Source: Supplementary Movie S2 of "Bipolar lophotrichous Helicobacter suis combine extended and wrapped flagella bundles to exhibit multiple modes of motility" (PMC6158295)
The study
The authors film live, unlabelled H. suis, a stomach bacterium of pigs and humans with a tightly coiled body and a tuft of 4-10 sheathed flagella at each end. They use fast phase-contrast microscopy in broth and in pig gastric mucin to study how bacteria with flagella at both ends swim, and compare this with a numerical model.

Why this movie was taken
It is one of the high-magnification recordings used to look at the flagellar bundles and the cell body of a single bacterium at the same time. The medium is Brucella broth (BB10) adjusted to pH 5 with HCl, at room temperature. 100X phase-contrast lens, no fluorescent marker, one panel. Recorded at 100 frames per second and displayed at 10 (printed label). Scale bar 5 µm. No clock is printed; the file supplied has 5 frames, and whether they are consecutive camera frames is unsure.

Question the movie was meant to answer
What do the flagellar bundles at each end do over these frames, and does the cell body move, turn or rotate?

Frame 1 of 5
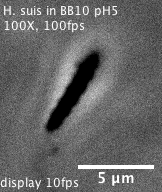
This Helicobacter suis cell is a coiled, rigid rod with a tuft of sheathed flagella at each pole. In such bacteria, membrane motors driven by ion flow turn each filament, and the filaments of a tuft can rotate together as one helical bundle. Because swimming at this scale is free of net torque, a turning bundle must make the body counter-rotate, and the body's own coil may add a little thrust. With a bundle at both ends, the cell has to coordinate them: H. suis is reported to swim mostly with the trailing bundle extended and the leading one folded back around the body, where it can still rotate (PMC10058440). The movie tests what each bundle does in acidified broth, a liquid without the mucin that would hinder swimming in mucus.

Here the cell is a single body about 6 µm long and 1 µm wide, and both flanks weave in step about every 1 µm, as a coil in projection would. Near the narrower pole, about 1.2 µm away and well off to one side, lies a small dark patch, and a faint trace slants from it away from the cell. Together they look like a bend and an arm of an extended helical bundle, though debris is possible. No bundle projects from the broader pole, but a shoulder stands out on one flank just over 1 µm behind it; this could be the shape of the pole or a bundle lying against the body. One frame cannot show whether the cell is swimming or its motors are turning.

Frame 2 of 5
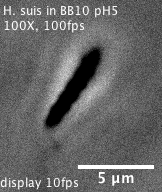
The cell has advanced broad pole first, which makes the narrow pole the trailing one and the extended bundle beside it the trailing bundle. The leading pole moves about 0.27 µm along the body axis. The trailing pole moves about 0.2 µm and also swings sideways by a similar amount, so the heading changes by one to two degrees. If these are consecutive camera frames, the cell makes roughly 20–25 µm/s, a plausible swimming speed, though flow or stage drift could also carry it this way.

The dark patch and its slanting trace move forward with the cell and keep the same shape and side. This strengthens their reading as an extended bundle and argues against stationary debris. The patch is slightly weaker, but the bend has not moved to a new place, so this step gives no sign of the helix turning. Thrust from this bundle therefore cannot be assumed; the leading bundle, still not seen projecting, could also be driving the cell.

The weaving of the rear and middle flanks stays in place along the body to within about 0.1 µm, so the coil has not visibly rolled.

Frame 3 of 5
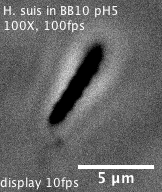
The cell keeps swimming broad pole first while its trailing bundle rides along with its shape unchanged, which makes a steadily pushing, turning bundle harder to assume. Both poles advance by about 0.25 µm, similar to the previous step, so thrust and drag seem to be in a steady balance with no reversal. Heading changes by about a degree.

The bundle again keeps pace: a very faint trace links the patch to the narrow pole, and the other arm slants away beyond it as before. The bend has kept its side and its form in three frames. In another recording from the same study, at the same camera rate, the bends beside the poles jump sides or vanish between frames, as turning helices would. Here the bundle may be idle, although a turn by nearly a whole number of rotations per frame would look the same.

The shoulder beside the leading pole flattens, while the coil's weaving farther back stays fixed along the body. A rolling rigid coil should shift that weaving too: H. suis is reported to advance about 0.6 µm per body turn (PMC10058440), which would mean nearly half a turn in this step. The change is confined to the leading part, so a bundle lying against the body there is a possible cause, though none is resolved.

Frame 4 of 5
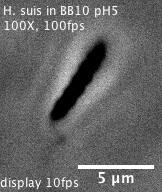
The cell keeps swimming broad pole first at a nearly constant pace, so something is still producing steady net thrust, with no stall or reversal. Both poles advance nearly 0.3 µm along the body axis, close to the last step, and the heading changes by only about a degree.

The trailing bundle travels with the body: its dark bend stays about 1.2–1.3 µm from the narrow pole on the same side of the axis, with the faint trace still slanting away beyond it. The simplest reading is an idle bundle towed behind the cell. A bundle in the related H. pylori has been seen to turn at about 66 Hz (PMC10058440), which at 100 frames per second should move the bend between frames; only a rate close to a whole number of turns per frame would hide the rotation.

The coil's weaving again stays fixed along the body, so no roll is detected. On the flank beside the leading pole, which had flattened, the widest point lies a little farther back, but the flank is not measurably fuller. No bundle is visible at the leading pole, so its wrapping and its part in the thrust are still inferred.

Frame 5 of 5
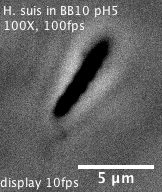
The cell is still swimming broad pole first at a steady rate, with its trailing bundle unchanged, so the drive more likely comes from elsewhere than from that bundle. Both poles advance by about 0.3 µm with almost no turn, and the bend and its slanting arm keep pace on the same side of the axis.

The shoulder beside the leading pole now stands out clearly again, farther back from the tip than in the first frame. On both flanks behind it, the coil's weaving slips rearward along the body by 0.05–0.1 µm, at most about a tenth of its spacing. That could be a small roll, but it is close to the measuring limit. A shoulder that changes much more than the coil fits a separate structure moving against the leading body, such as a wrapped bundle.

Over the whole clip the cell advances just over 1 µm without reversing, about 26 µm/s if the frames are consecutive. The study's own caption for this recording calls the extended bundle inactive and the wrapped one active. The still rear bundle agrees with the first part; the wrapped bundle is not resolved here and its rotation is not shown.

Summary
*H. suis* swims by turning flagellar tufts with ion-driven motors, and it usually swims with the trailing bundle extended and the leading one wrapped around the body (PMC10058440). In this clip, about 40 ms if the frames are consecutive (0, 10, 20, 30, 40 ms), one cell about 6 µm long advances just over 1 µm, broad pole first. It covers roughly 0.2–0.3 µm per frame, about 26 µm/s on average, without reversing and with heading changes of no more than two degrees. Travel along the body axis suggests self-propulsion, although no reference object rules out flow or stage drift. An extended bundle beside the narrow, trailing pole, seen as a dark bend with a faint slanting arm, travels with the cell in all five frames and keeps its shape and side. It is probably idle and towed. The shoulder beside the leading pole is present in frame 1, flattens by frame 3 and returns farther back in frame 5, while the coil's weaving behind it hardly shifts along the body. No bundle projects from the leading pole.

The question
The movie answers this partly. The body clearly moves: both poles advance together in every frame from 1 to 5, and the cell hardly turns. Rotation about the long axis is not detected: the coil's weaving stays fixed along the body to within about 0.1 µm per step, apart from a possible slight roll between frames 4 and 5. Rolling by almost exactly whole turns per frame would be missed. The trailing bundle stays extended and shows no rotation in any frame. In another recording from the same study at the same camera rate, such bends change side or vanish between frames. This agrees with the study's caption for this movie, which calls the extended bundle inactive and the wrapped bundle active. The wrapped bundle is not resolved; the changing shoulder in frames 1, 3 and 5 is at most an indirect sign of it.

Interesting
First, the cell swims at a normal speed while its extended bundle appears still, so the thrust probably comes from the bundle wrapped at the leading end. Confidence is moderate that the rear bundle is idle, because turning close to a whole number of times per frame would look the same, and low that wrapping supplies the drive. Filming at 500–1000 frames per second would test both.

Second, the body shows far less roll than expected. *H. suis* is reported to advance about 0.6 µm per body turn, at about 45 turns per second (PMC10058440), so 1 µm should bring more than one and a half turns. A slow roll would also explain why an idle bundle fixed to the body is not swept around it. Yet an active bundle needs a balancing torque, so some body rotation is expected. Confidence is moderate that the coil stays in place between frames, low about the cause. Faster filming, with an exposure that keeps detail inside the dark body, would settle it.

Third, the shoulder changes while the coil behind it does not. It could be a turning wrapped bundle, a flexing part of the leading tuft, or a small tilt of the pole out of focus. Confidence is low with five frames. Labelled flagella, or longer recordings showing whether the shoulder recurs at a regular rate, would separate these.

